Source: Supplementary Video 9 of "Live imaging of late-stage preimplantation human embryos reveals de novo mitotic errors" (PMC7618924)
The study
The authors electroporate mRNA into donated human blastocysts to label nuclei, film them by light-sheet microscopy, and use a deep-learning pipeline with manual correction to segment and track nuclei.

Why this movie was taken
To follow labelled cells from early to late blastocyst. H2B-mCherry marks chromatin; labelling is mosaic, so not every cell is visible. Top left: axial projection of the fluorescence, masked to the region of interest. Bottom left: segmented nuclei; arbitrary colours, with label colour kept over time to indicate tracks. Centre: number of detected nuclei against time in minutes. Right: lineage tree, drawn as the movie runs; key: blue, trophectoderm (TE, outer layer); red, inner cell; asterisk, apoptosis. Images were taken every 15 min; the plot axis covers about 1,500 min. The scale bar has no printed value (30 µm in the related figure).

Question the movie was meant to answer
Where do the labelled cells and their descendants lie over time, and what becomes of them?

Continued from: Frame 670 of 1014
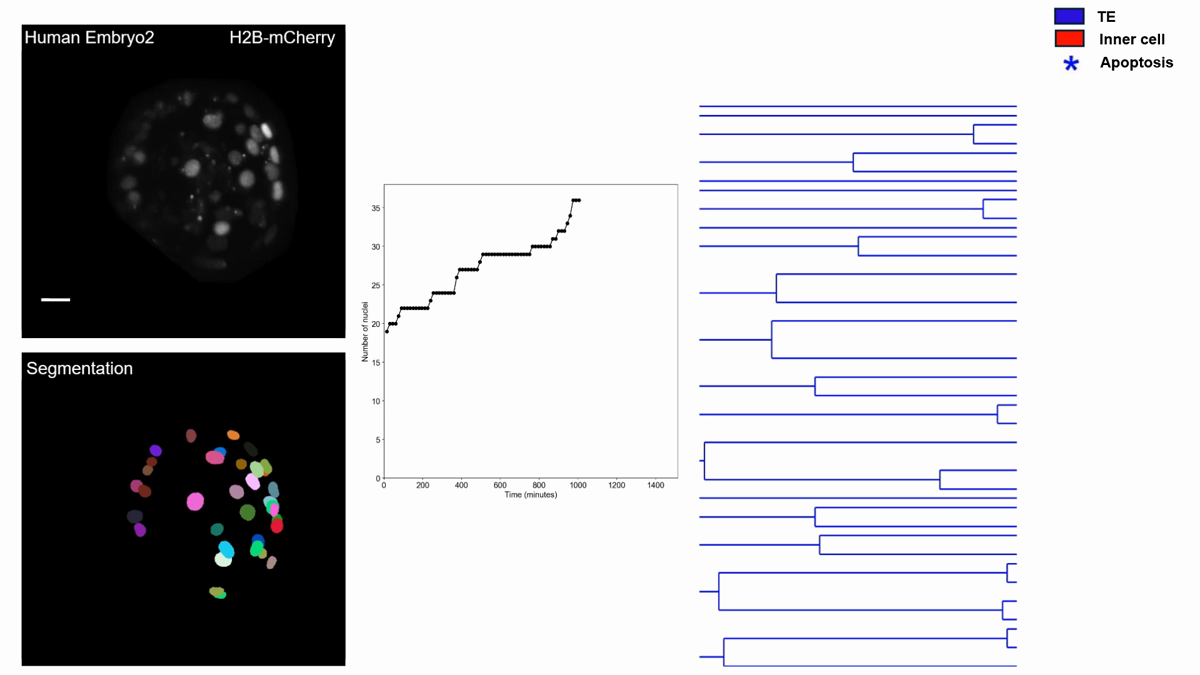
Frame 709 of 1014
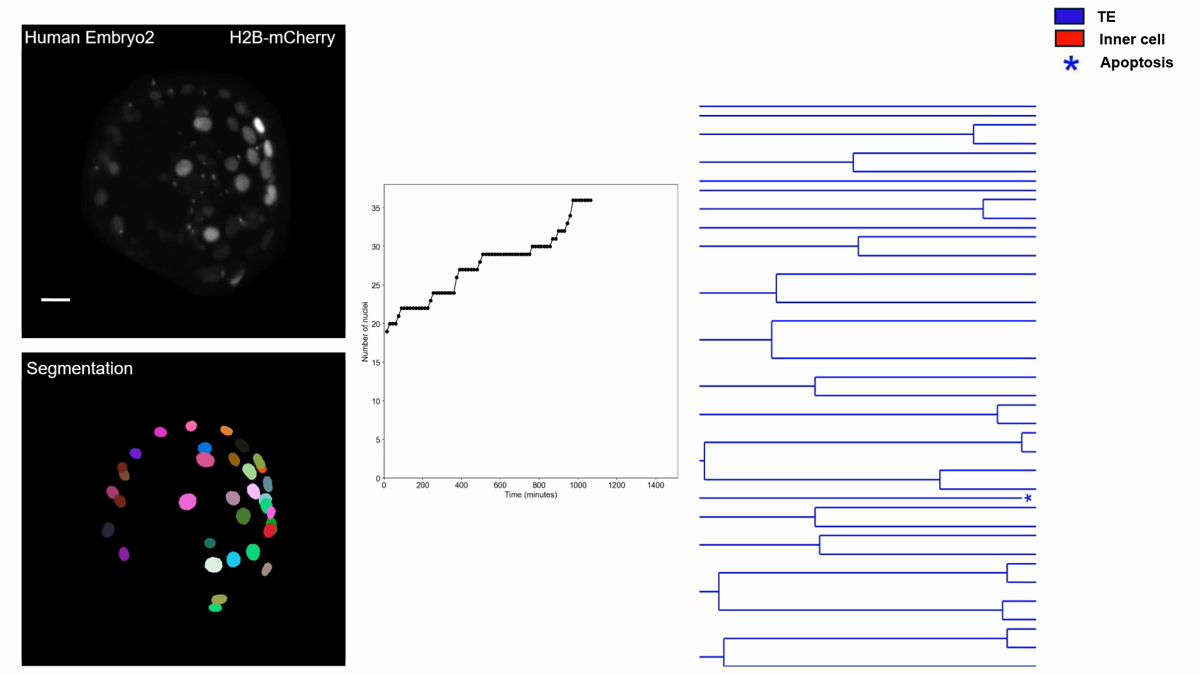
The trophectoderm is scored as losing its first tracked cell while gaining another by division, so the count stays at 36 despite this turnover. A nucleus at the upper wall splits into two thin plates, as at anaphase, that become small nuclei and move apart along the margin. This matches a new fork near 1,020 minutes on a branch whose sister divided about four hours earlier, showing that even sister cycles drift apart; the mitotic burst was therefore not quite over.

Apoptosis is marked at nearly the same time on an undivided, TE-scored branch. The best candidate is a small label at the cluster's lower end, which vanishes as the pair appears. Since the collapse it had outlined only a small bright spot at the edge of a dim nucleus, which could be condensed chromatin but could also be a misplaced track. Stress from collapse may have contributed, but one death cannot show that.

The ring widens by roughly another eighth in both directions, remaining below its pre-collapse size. Continued refilling after a possible cell loss suggests that neighbours kept, or quickly restored, the epithelial seal. No inner fate is marked.

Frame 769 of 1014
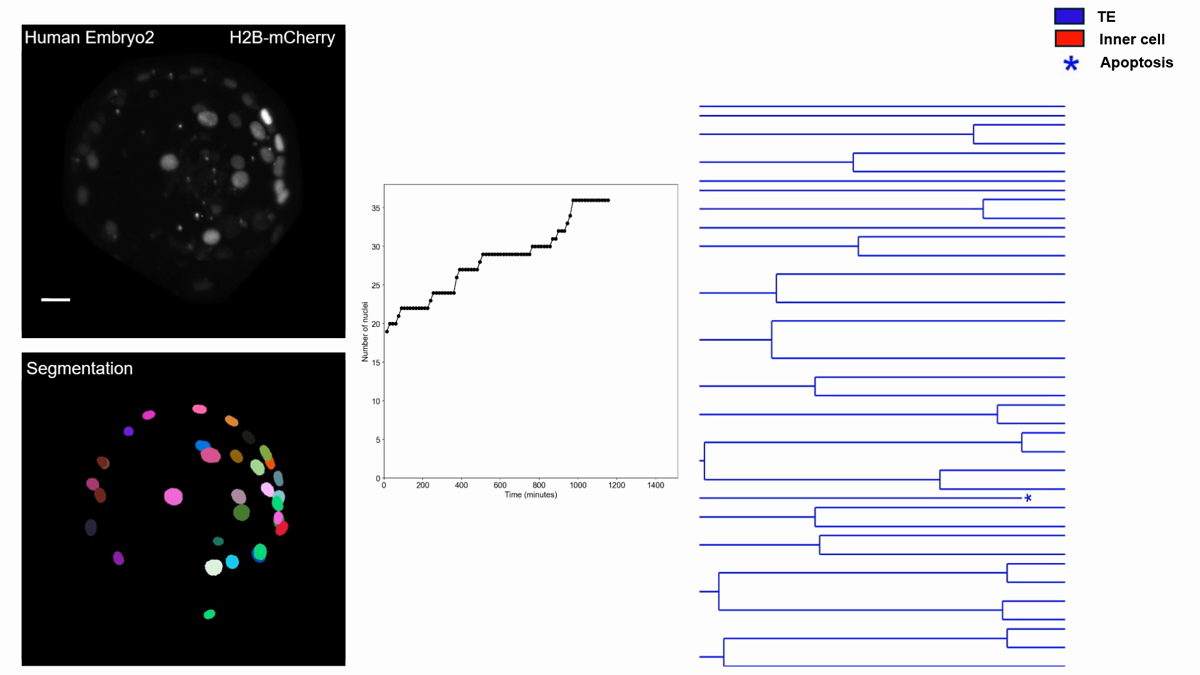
The trophectoderm keeps refilling the blastocoel without dividing. The ring of nuclei widens by a little under a fifth and lengthens by a little over a tenth in about 90 minutes, yet both dimensions are probably still about a tenth below their values just before the collapse. Collapse took one interval but recovery takes hours, as expected if a sudden leak empties the cavity and slower ion-driven water influx refills it. The labelled nuclei spread apart in nearly the same order, which fits stretching of the wall rather than cell rearrangement.

The count stays at 36 to about 1,155 minutes, with no new fork, death or inner fate. This follows the mitotic burst, so most labelled cells are probably in interphase. Two nuclei at the lower margin shrink and disappear, and a bright patch of H2B-mCherry there vanishes too. Their tracks evidently continue, so expansion has probably carried them beyond the displayed volume; that fits lost visibility better than apoptosis.

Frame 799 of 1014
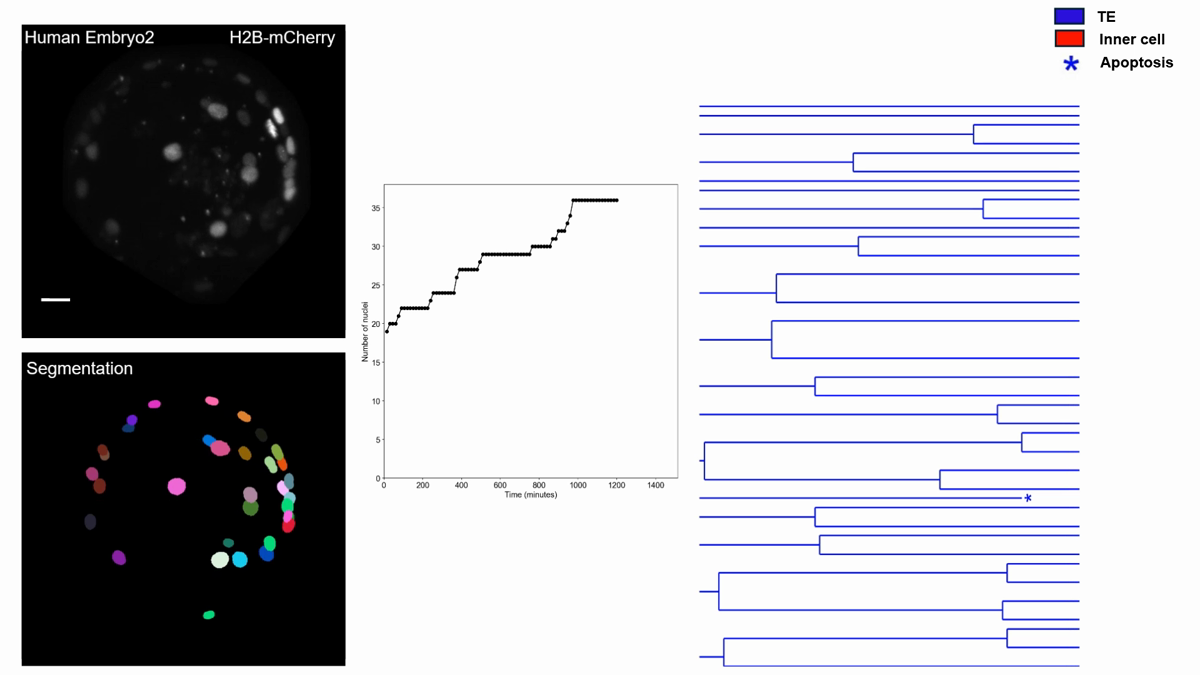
The blastocoel is still refilling, but more slowly, and one trophectoderm cell may be preparing to divide. The ring of nuclei grows only about 5% in each direction over some 45 minutes, well below its early recovery rate. A wall that resists further stretching as pressure returns could explain this, although slower fluid transport or a small leak is also possible. Labelled cells keep nearly the same order, while an overlapping pair at the lower cluster separates, consistent with stretching or slight rotation.

In the upper cluster, one nucleus becomes narrower and much brighter beside an already bright neighbour. This probably reflects H2B-mCherry concentrating as chromatin condenses for mitosis. The cell also moves toward the margin, so seeing its flattened nucleus edge-on could contribute; early death is not excluded.

No new fork or death is marked, and the count holds at 36 to about 1,200 minutes. A nucleus emerging beside another in the opposite upper wall was therefore probably hidden, not newly born. Every surviving branch remains TE.

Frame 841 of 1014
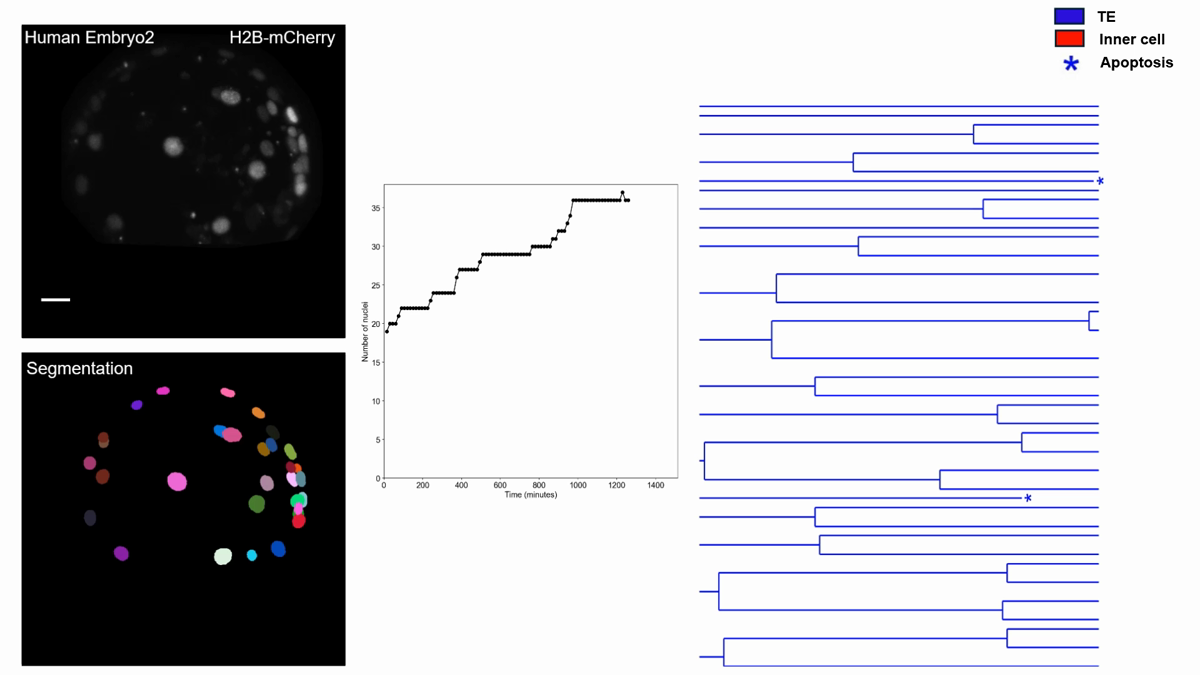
A trophectoderm cell divides as another is scored dead, so the labelled population again shows turnover while the blastocyst slowly expands. In the upper cluster, one of the two bright nuclei turns into a short bar and is replaced by two smaller nuclei. This fits metaphase followed by separation, and supports the earlier suspicion of mitosis over early death. The new fork, near 1,230 minutes, is a second division about 16 to 17 hours after the first. One daughter projects inward, but both are scored TE.

The count reaches 37, then falls to 36 as apoptosis is marked on a branch that had never divided. The best candidate is a lower-cluster nucleus whose label vanishes with the drop. A dim, lobed patch of H2B-mCherry with a small bright spot stays at that place, so the chromatin has not cleared and no clean breakdown is seen. Two deaths hours apart suggest limited cell loss, with no clear cause.

The ring widens by about 5%, mostly on the cluster side, consistent with continued filling, perhaps with rotation. Three other nuclei disappear without matching count losses; one lay beyond the newly flat image edge, so these are probably hidden.

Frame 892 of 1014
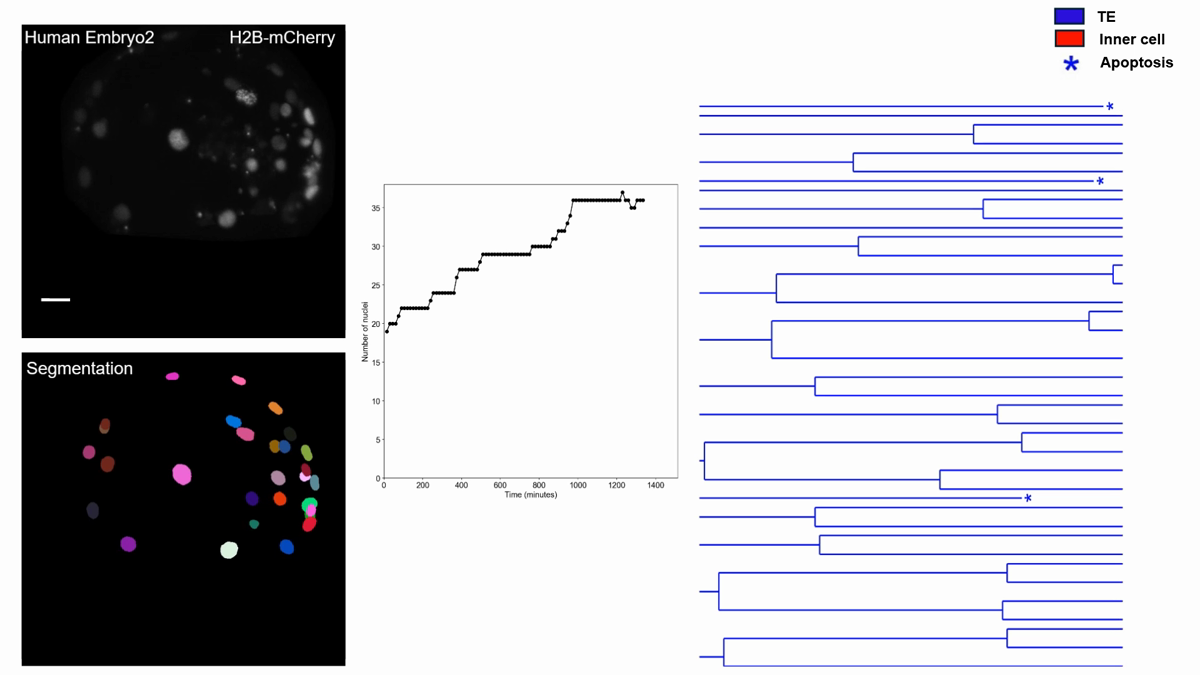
A trophectoderm cell divides shortly after another is scored dead, continuing the one-for-one turnover. In the lower cluster, one cell's H2B-mCherry condenses into a very bright bar, as at metaphase, then separates into two compact masses that become distinct, dimmer nuclei. The new fork, near 1,305 minutes, is a second division about 17 to 18 hours after the first, and both daughters are scored TE although they project inward.

The count had fallen to 35 near 1,275 minutes, when apoptosis was marked, and now returns to 36. The best candidate is a small lower-cluster nucleus whose segmented outline shrinks and then disappears at that time. Its dim H2B-mCherry remains as a patch that becomes more angular, with bright grains at one end; that could be chromatin breaking down, but it is too faint to be sure. All three deaths fall on branches that never divided; those cells may have been compromised, perhaps by handling or imaging stress, but three are too few to tell.

The ring widens by only about 5%, consistent with slow filling. Two nuclei briefly reappear beyond the usual lower edge without raising the count, supporting the view that such cells were hidden. An upper-cluster nucleus turns bright and clumpy, possibly entering mitosis.

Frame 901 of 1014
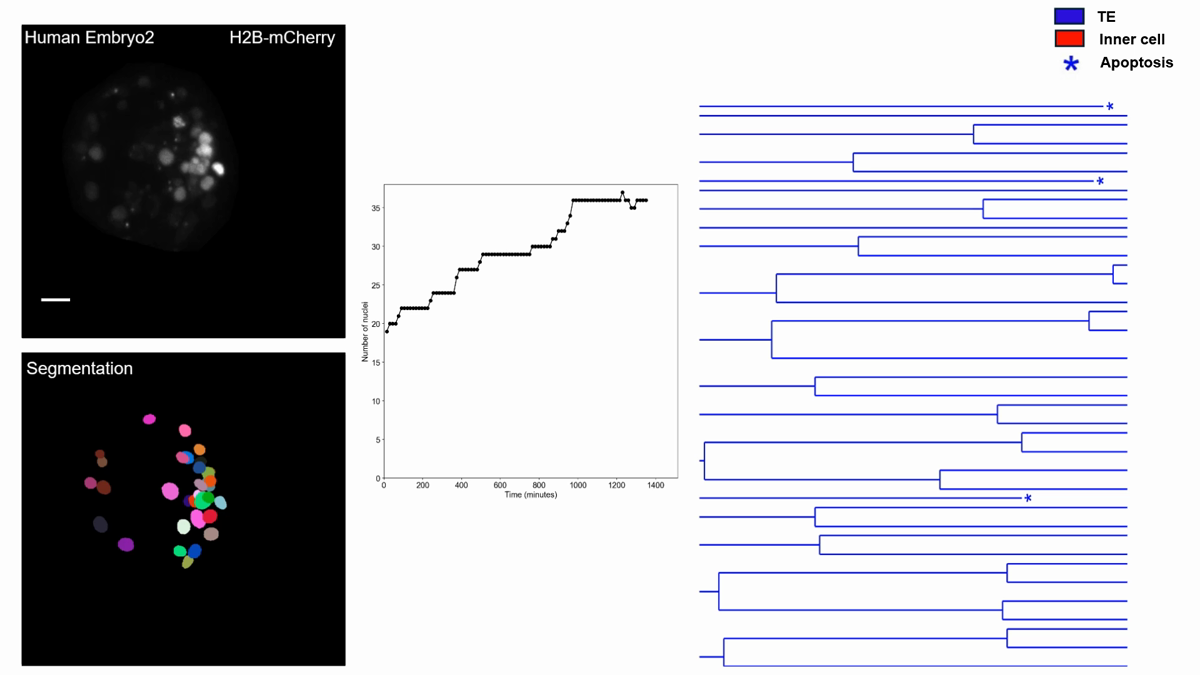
The blastocyst collapses a second time, about seven hours after the first and again within roughly one 15-minute interval. The ring of nuclei narrows by about 40%, and nuclei at its opposite ends move about a quarter closer together. Shortening along both axes favours fluid loss over rotation, so the refilled wall has probably leaked again and recoiled. Most of the movement is on the cluster side, while the wall across the cavity hardly shifts; that side may be held in place, or the embryo may have drifted.

Cluster nuclei crowd together and look rounder, as expected when a stretched epithelium relaxes. One compact, very bright nucleus is left outside the recoiling line of nuclei; its cell may be held at the outer surface or squeezed out of the wall, but no death is marked. A division about 45 minutes earlier and the recent death are possible triggers, but the timing proves neither. The count stays at 36 with no new fork or death, so nuclei reappearing at the lower margin were hidden, not lost, as suspected. Every branch remains TE, so this crowding is not internalisation. The clumpy upper-cluster cell is more compact but has not visibly divided, so it was in or near mitosis as the wall gave way.

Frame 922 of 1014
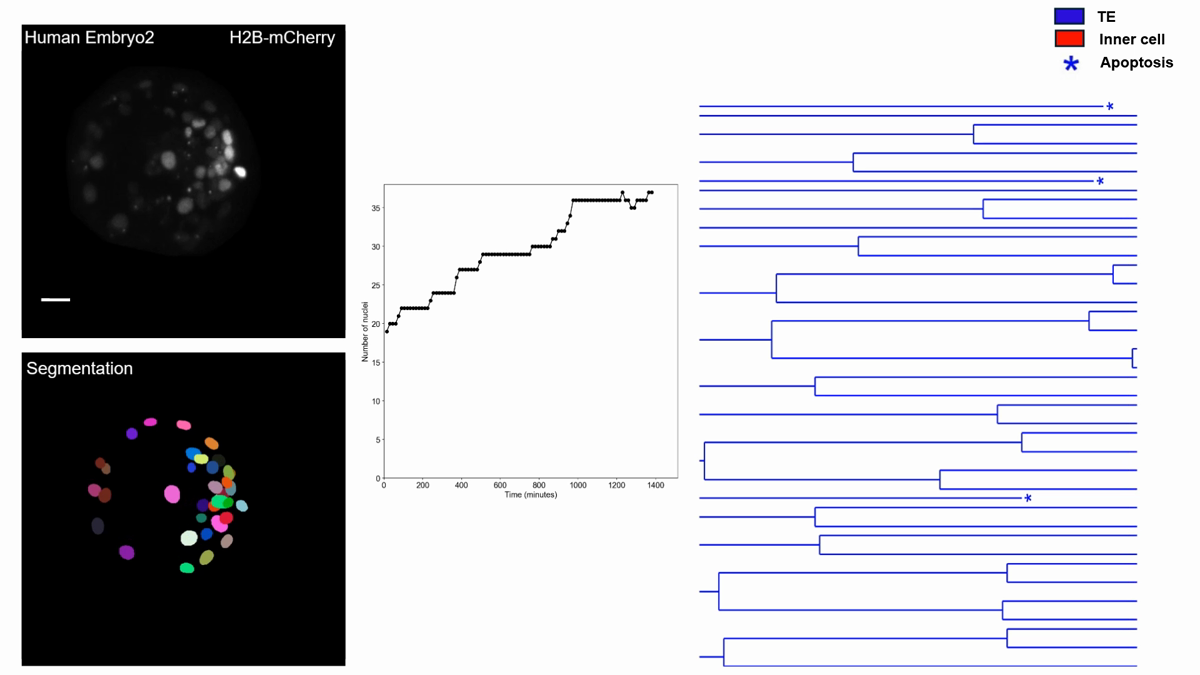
The trophectoderm begins refilling the blastocoel almost at once after the second collapse, while one of its cells completes division. Within about 30 minutes the ring of nuclei widens by roughly a sixth, mainly on the cluster side, but barely lengthens. Several nuclei near the upper margin flatten along the wall, as expected if returning fluid stretches the epithelium. Such quick recovery again suggests a brief leak and sustained ion-driven water influx.

The clumpy upper-cluster cell was indeed entering mitosis: its nucleus gives way to two small ones that move apart. The new fork, near 1,365 minutes, is a second division about 19 hours after the first and two hours after its sister's; both daughters are scored TE. Mitosis therefore spans this collapse too, so collapse did not block division, and rounding of a mitotic cell could have loosened the seal, though that remains a guess.

The count rises only from 36 to 37, without apoptosis, so nuclei appearing in the wall across from the cluster and in the lower cluster were probably hidden earlier.

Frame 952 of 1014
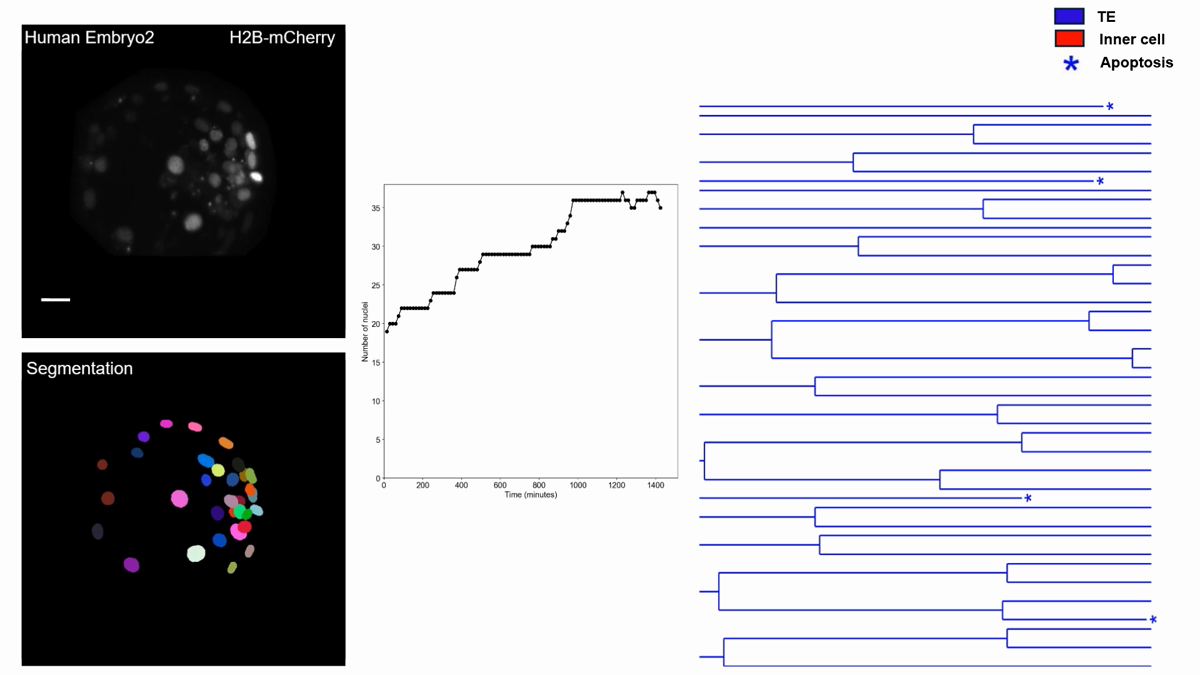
The trophectoderm is scored as losing cells while it keeps refilling the blastocoel. The count falls from 37 to 36 to 35 in consecutive intervals near 1,410 to 1,425 minutes, but only one new apoptosis is drawn, so the other loss is either an unmarked death or a lost track. The marked cell belongs to the lineage probably founded by the isolated cell across the cavity; it was born near the first collapse and lived about 7 to 8 hours. It matches the dimmer nucleus of a close pair there, whose label ends first. That nucleus, with a bright speck beside it, is still visible afterwards, so the fluorescence does not show the cell breaking down. As the first recorded death on a branch that had divided, it shows that scored losses are not confined to non-dividing cells, as the earlier deaths hinted.

The second loss cannot be placed yet: one label of another close pair in that wall and a small lower-cluster nucleus vanish together.

The ring widens by about 13% and lengthens by about 7%, and nuclei flatten along the cluster's outer wall, fitting renewed stretch from water influx. A lowermost nucleus vanishes beyond the flat image edge, so it was probably hidden. Survivors remain TE.

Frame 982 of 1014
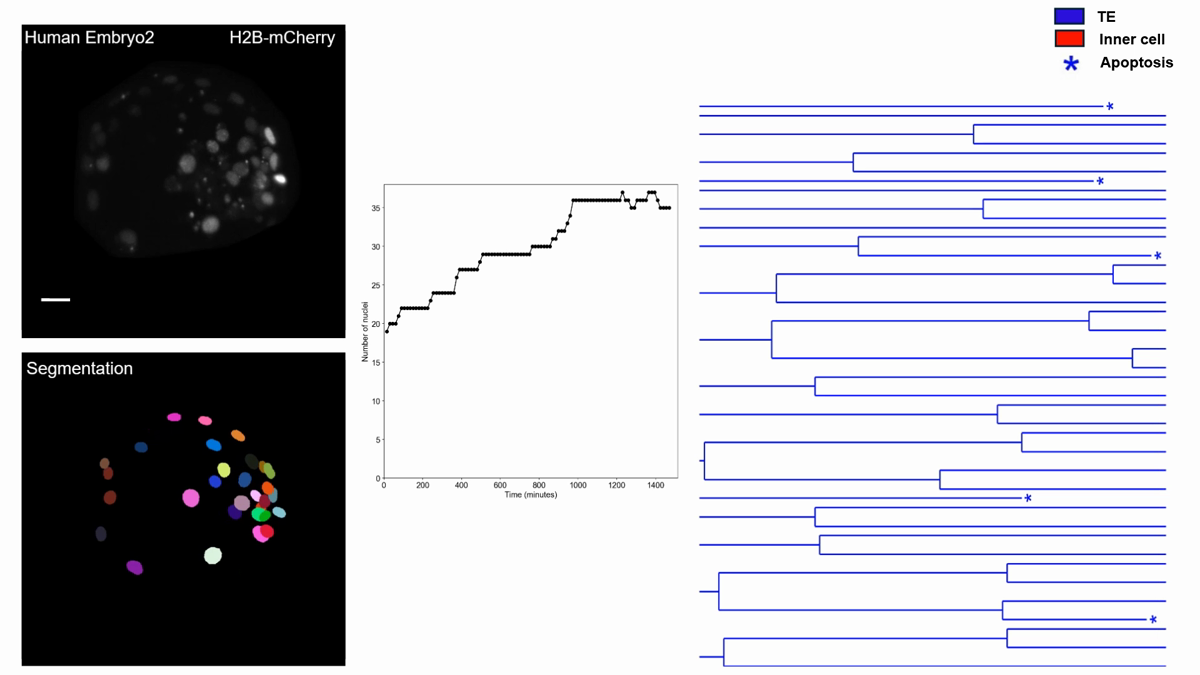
The trophectoderm keeps refilling the blastocoel after another scored loss. The ring of nuclei widens by about 12% and lengthens by rather less in some 45 minutes, mostly on the cluster side. Its cells hold nearly the same order, so the wall is probably stretching under ion-driven water influx, with a tight-junction seal good enough to build pressure despite recent deaths.

A fifth apoptosis, dated to about 1,425 minutes, now accounts for the unmatched loss; the 35 surviving tips equal the count, which holds without new divisions. The dead cell was born near 510 minutes, so it lived roughly 15 hours, and its lineage began in the cluster. The small lower-cluster nucleus that vanished as the count fell carries the label of one of the pair born then, so it is the best match, although its breakdown is not seen and its label may have moved to a different nucleus during the first collapse. The other candidate, in the wall across from the cluster, has reappeared beside its neighbour without raising the count. Other nuclei come and go along the margins without count changes, so they are probably hidden. Survivors remain TE.

